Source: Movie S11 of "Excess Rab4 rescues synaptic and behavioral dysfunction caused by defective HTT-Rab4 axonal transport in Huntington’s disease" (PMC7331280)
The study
The authors ask whether HTT, the protein carrying an expanded polyglutamine tract in Huntington's disease, has a role in the transport of Rab4-containing vesicles along axons. They use Drosophila larvae, mouse brain extracts and human neurons derived from induced pluripotent stem cells (iNeurons).

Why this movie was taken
It is the normal (WT) control for a comparison with patient neurons. A WT iNeuron, differentiated for 21 days, was transfected with mCherry-Rab4 and imaged live at 100x two to four days later. The single greyscale panel shows mCherry-Rab4 fluorescence; bright puncta are treated as Rab4-containing vesicles. The caption calls the filmed structure a neurite; the frames do not mark which end leads to the cell body. The exact WT line is not stated for this movie (the related figure uses one with 25 glutamine repeats). 148 frames, about 0.5 s apart, covering about 73.5 s by the printed clock. Scale bar 5 µm.

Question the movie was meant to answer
How do Rab4 puncta behave over time in a normal human neurite: do they move, and if so, in what direction and how?

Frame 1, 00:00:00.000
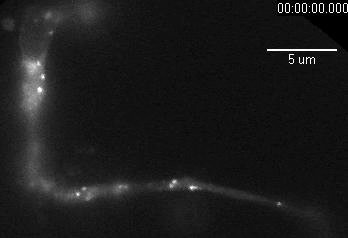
This human neuron's neurite is a supply line: motor proteins haul membrane cargo along its microtubules, and Rab4 marks some of that cargo. From other work, GTP-bound Rab4 sits on early endosomes and helps return internalised receptors quickly to the surface, while inactive Rab4 can be held in the cytosol by GDI. In axons, kinesins generally carry vesicles outward and dynein carries them back, and HTT can act as a scaffold between motors and cargo. The experiment asks how Rab4 vesicles travel when HTT is normal, as a baseline for patient neurons.

At this moment, mCherry-Rab4 is both punctate and diffuse. Compact puncta, probably single vesicles or small endosome clusters, lie along one edge of the broad segment, in groups beyond the bend and farther along the thin process, with one isolated punctum in its distant stretch. The haze filling the neurite is probably cytosolic Rab4 plus unresolved or out-of-focus membrane; it is strongest in the broad segment, where thicker cytoplasm alone could account for it. The uneven spacing could reflect moving cargo caught in passing or vesicles parked at local sites, and one frame cannot separate these. With the cell body unmarked, any movement can be described only as toward the broad segment or toward the thin end.

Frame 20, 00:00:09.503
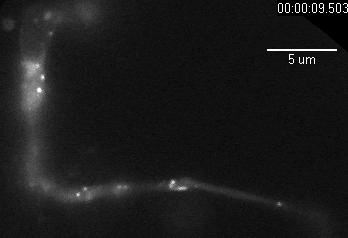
Rab4 membrane starts to travel in both directions at once, while most bright puncta stay put. The brightest punctum on the thin process barely shifts for about 5 s, then advances toward the broad segment by roughly 0.7 µm in the next 4.5 s, about 0.15 µm/s on average, and closes on the neighbouring cluster. A much dimmer carrier behind it runs the same way, about 1.5 µm between 3 and 9.5 s, at up to 0.3 µm/s. Another dim one, on the bend side of the cluster, pauses for about 3 s and then moves roughly 0.7 µm toward the thin end, so the cluster is being approached from both sides.

Pauses followed by one-way displacement suggest motor pulling. If the microtubules share one polarity, as in axons, opposite motors are at work; in a mixed-polarity neurite, one motor type could drive both directions. The pace sits at the slow end of Rab4 runs in fly larval axons [PMC13070254], so drag, tethering or opposing motors may hold these carriers back.

The bright carrier stretches along the neurite as it moves, too much for blur at this speed, so it is probably a tubulating endosome or closely spaced vesicles separating. The other bright puncta look parked, and the neurite itself is not drifting.

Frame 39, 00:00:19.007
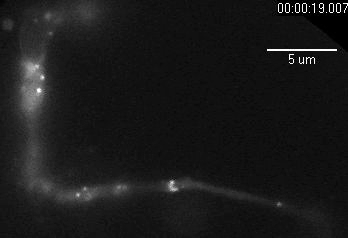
Three Rab4 carriers have now converged on the cluster on the thin process and slowed there, two from the thin-end side and one from the bend side. The bright carrier's front is already beside the cluster at the start. Its stretched rear then draws in toward the broad segment by about 0.5 to 0.7 µm, mostly by 14 s, and over the last 5 s the pair tightens only slightly into a compact, hooked group. A front that stops while the rear catches up fits either a tubular endosome shortening or closely spaced vesicles piling up. The dim carrier behind it covers about 1 µm more and slows just beyond the group, and the dim one from the bend side creeps up to the opposite face.

Slowing on both approaches points to something local to this site, such as a tether, microtubule ends or crossings, or crowding by the resident endosomes; which one is a guess. The carriers may be docking, and early endosomes can fuse with one another, but distinct lobes persist, so the frames show contact or close proximity rather than fusion.

The other bright puncta stay in place, including the isolated one farther out. Most bright Rab4 membrane is parked over these 19 s, and the runs seen are short, slow and interrupted.

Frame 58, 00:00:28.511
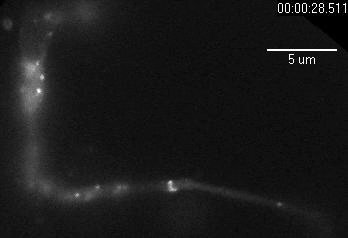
Two Rab4 carriers now run toward the thin end, one from a long pause in the group just past the bend and one, much dimmer, along the thin process. The first, the second bright punctum to run, holds still until about 24 s, barely shifts by 25.5 s, then covers roughly 0.8 µm in 3 s (about 0.3 µm/s), separating from its neighbour, which stays almost in place. This seemingly parked vesicle was therefore paused and still able to move. The abrupt start and sustained direction fit motor engagement or release from a tether better than diffusion.

The dim carrier becomes resolvable about 1.5 µm beyond the cluster, leaves at about 19 s, runs about 2 µm by 26 s at close to 0.3 µm/s, and then pauses. Whether it came from the cluster is not shown. Two cargos of very different brightness moving at the same speed suggests a similar motor state on both.

The first bright carrier stays with the cluster on the thin process, which changes shape slightly but moves only about 0.1 µm, so its stall has lasted. The other bright puncta hold position.

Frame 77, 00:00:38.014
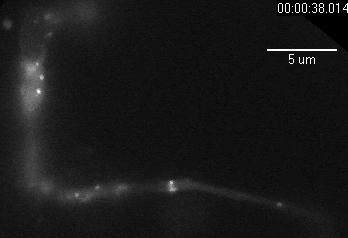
Rab4 transport winds down as two carriers finish their runs toward the thin end and park. The second bright carrier advances another 0.25 µm until 30 s, then slips back slightly and rests, more than 1 µm short of the next visible Rab4 cluster. The dim carrier on the thin process ends its pause at about 29.5 s, runs roughly 0.9 µm farther in the same direction by 33.5 s, and then stands still about midway along the stretch between the cluster and the isolated punctum, closer to the latter. Both stop where no other labelled membrane is resolved, so crowding by labelled endosomes is an unlikely cause. Motor detachment, a local tether, a microtubule end or balanced opposing motors remain possible, and unlabelled organelles could be in the way.

The first bright carrier and its resident cluster, now together for about 20 s, shift only within their site: the hooked group becomes two lobes lying across the neurite, with movement of about 0.1 µm. This fits tethered membranes jostling or turning, and the separate lobes still give no evidence of fusion.

The bright puncta in the broad segment and the isolated one also stay put. Rab4 carriers here run for a few seconds and pause between runs.

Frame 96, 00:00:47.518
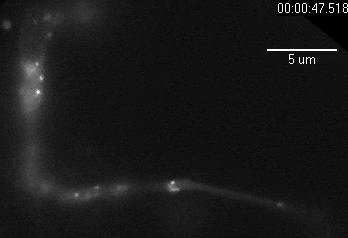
The joined Rab4 membranes on the thin process keep remodelling without leaving their site, and elsewhere only a short dim run is seen. Between 38 and 41 s, the lower lobe stretches toward the thin end by roughly 0.3 to 0.4 µm, turning the stacked pair into an open hook. The upper lobe barely shifts, and the lower lobe then draws back by a little over 0.1 µm by 47.5 s. One part moving while the other stays suggests a flexible membrane held at one point, perhaps a short endosomal tubule drawn out by a motor. A small vesicle sliding within the cluster, or the whole group turning, would look similar at this resolution. The group was also hooked near 19 s, so these shapes probably come and go rather than marking steps toward fusion or sorting.

Near the bend, a small Rab4 punctum emerges from a diffuse patch at about 41 s, moves roughly 0.4 µm toward the thin end in 2 s and parks alongside the second bright carrier. That carrier twitches by 0.1 to 0.2 µm as it arrives but otherwise rests where its run ended. The dim carrier parked on the thin process is lost from view after about 44 s, through bleaching, defocus or departure. The other bright puncta hold position.

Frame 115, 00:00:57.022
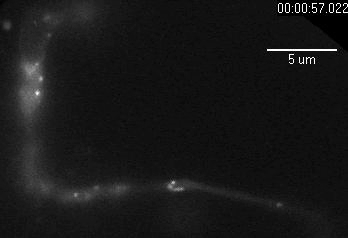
The bright Rab4 carriers make no run in these 9.5 s; the clearest activity is again a slow reshaping of the joined membranes on the thin process. The lower arm of the hook reaches roughly 0.3 µm farther toward the thin end, while the upper lobe stays almost in place, so the hook is longer and more open by 57 s. That the same arm lengthens in the same direction a second time favours weak, intermittent pulling on a partly anchored endosomal tubule over random jostling, although a small vesicle creeping along the cluster would look alike. No piece is seen to break away, so there is no evidence of a recycling carrier budding off.

The small dim punctum parked beside the second bright carrier probably sets off again: a faint track leads from there toward the thin end between about 51.5 and 56 s, roughly 1.3 µm, to the next group. It is close to the limit of detection, so this run is tentative.

The second bright carrier has now been stopped for about 27 s, far longer than its run. It, the isolated punctum and those in the broad segment shift by about 0.1 µm or less, too little to call transport. Long pauses remain the usual state of the brighter Rab4 membrane.

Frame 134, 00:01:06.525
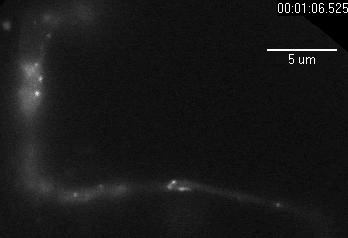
Dim Rab4 carriers move again on both sides of the cluster while the joined membranes there partly separate. From about 60 s, one travels along the thin process from near the isolated punctum toward the broad segment, covering about 1.3 µm by 66.5 s at 0.2 µm/s. On the bend side, another runs roughly 1 µm toward the thin end between 60.5 and 65 s and reaches the cluster, so this site again receives a carrier.

Within the cluster, the hook's lower arm is distinct from the upper part by 62 s, and by 66.5 s its leading end lies roughly 0.3 µm farther toward the thin end. The upper part stays anchored. The gap weakens the reading of one stretching tubule and makes a vesicle or short tubule sliding along a parked partner more likely. Fission of a pulled tubule would look the same, and a thin or dim bridge could still join them, so budding is not shown.

The second bright carrier also moves again after about 30 s at rest. It creeps roughly 0.3 µm toward the thin end, mostly between 59 and 63.5 s, then stops, while its old neighbour stays put. At under 0.1 µm/s, this is slower than its earlier run, but the repeated direction suggests renewed motor engagement. The other bright puncta remain parked.

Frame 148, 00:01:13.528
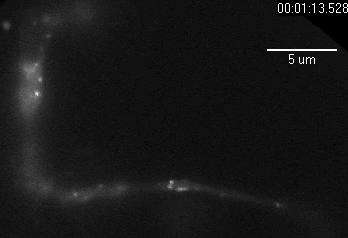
The dim Rab4 carrier on the thin process keeps travelling toward the broad segment, covering roughly 1.2 µm in these 7 s, about 2.5 µm since it set off near 60 s. Its fairly steady 0.15 to 0.2 µm/s, with no clear pause, fits motor hauling better than diffusion. It is still about 2.5 µm short of the cluster when the movie ends. Being so dim, it probably carries little labelled Rab4, like most of the carriers seen to run here, so judging by bright puncta alone would understate transport.

The cluster's lower arm stops advancing and slips back by about 0.1 µm, and the two puncta of its upper part shift slightly the same way, which favours several tethered vesicles or lobes over one tubule. From about 71 s, a dim punctum is resolved roughly 0.6 µm beyond the arm's tip. It may have come off the arm, but it emerges from the neurite's haze, so release is not shown. The second bright carrier and other bright puncta stay parked.

Over 73 s, Rab4 membrane in this normal neurite moves both ways, slowly and intermittently, while most bright puncta rest. Without marked polarity, neither direction can be called anterograde.

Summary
Motor proteins probably haul Rab4-bearing endosomes along this neurite's microtubules; most bright puncta are parked at any moment, while much dimmer carriers do much of the travelling. The first bright carrier pauses for about 5 s, runs roughly 0.7 µm toward the broad segment by 9.5 s, and stalls against a resident cluster by 19 s. Over the same time a dim carrier follows it for about 2.5 µm and another approaches the cluster from the bend side by about 1 µm. The second bright carrier leaves the group past the bend near 25 s, covers about 1.1 µm toward the thin end by 30 s, rests for about 30 s, then creeps 0.3 µm the same way. A dim carrier runs about 3 µm toward the thin end from 19 to 33.5 s with one pause of 3 to 4 s. Another travels about 2.5 µm toward the broad segment from 60 s to the end, and a third runs 1 µm into the cluster at 60.5 to 65 s. The cluster reshapes throughout: compact at 19 s, stacked at 38 s, hooked at 57 s, partly separated at the end, without demonstrable fusion or budding. Puncta in the broad segment shift together by about 0.3 µm over the whole movie, in step with its outline, so slow neurite displacement explains this better than transport.

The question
The movie answers partly. Rab4 puncta do move in this normal neurite, in both directions along it, in runs of about 0.15 to 0.3 µm/s, most of them interrupted by pauses. This is at the slow end of Rab4 runs reported in fly larval axons [PMC13070254]. The frames at 0 and 19 s show a bright run toward the broad segment; those at 19 and 38 s show the opposite run; successive frames between 19 and 33.5 s and from 60 s on show the longest dim runs, one each way. Most bright puncta, including the isolated one, make no run. Neither direction can be named anterograde or retrograde, because the cell body is unmarked. One neurite with a few runs cannot give reliable frequencies or speeds, or test the role of HTT.

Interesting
1. One site stops carriers arriving from both sides, and holds the bright one for about 55 s while its parts rearrange. It could be an endosome docking or sorting site. The stall is clear; its function is a guess. Two-colour Rab4 with Rab5, Rab11 or microtubule labels, plus super-resolution imaging, could test this.

2. Two carriers, one bright and one dim, pause and then resume in their original direction, after about 30 s and 3 to 4 s. Motors may stay bound through pauses, keeping a directional bias. Reconstituted vesicles with dynein and kinesin-3 also pause and can reverse [PMC10662051], so persistence is not automatic. Confidence is low from two vesicles. Many tracked pauses, with kinesin or dynein acutely inhibited, would test it.

3. The bright residents barely travel, while several dim carriers make the longest runs. Large endosomes may be tethered and small carriers more mobile. Confidence is modest, because two bright puncta do run, parked dim puncta are easily missed in the haze, and the signal fades, probably by bleaching. Brightness-sorted tracking at endogenous Rab4 levels would also check for overexpression effects.

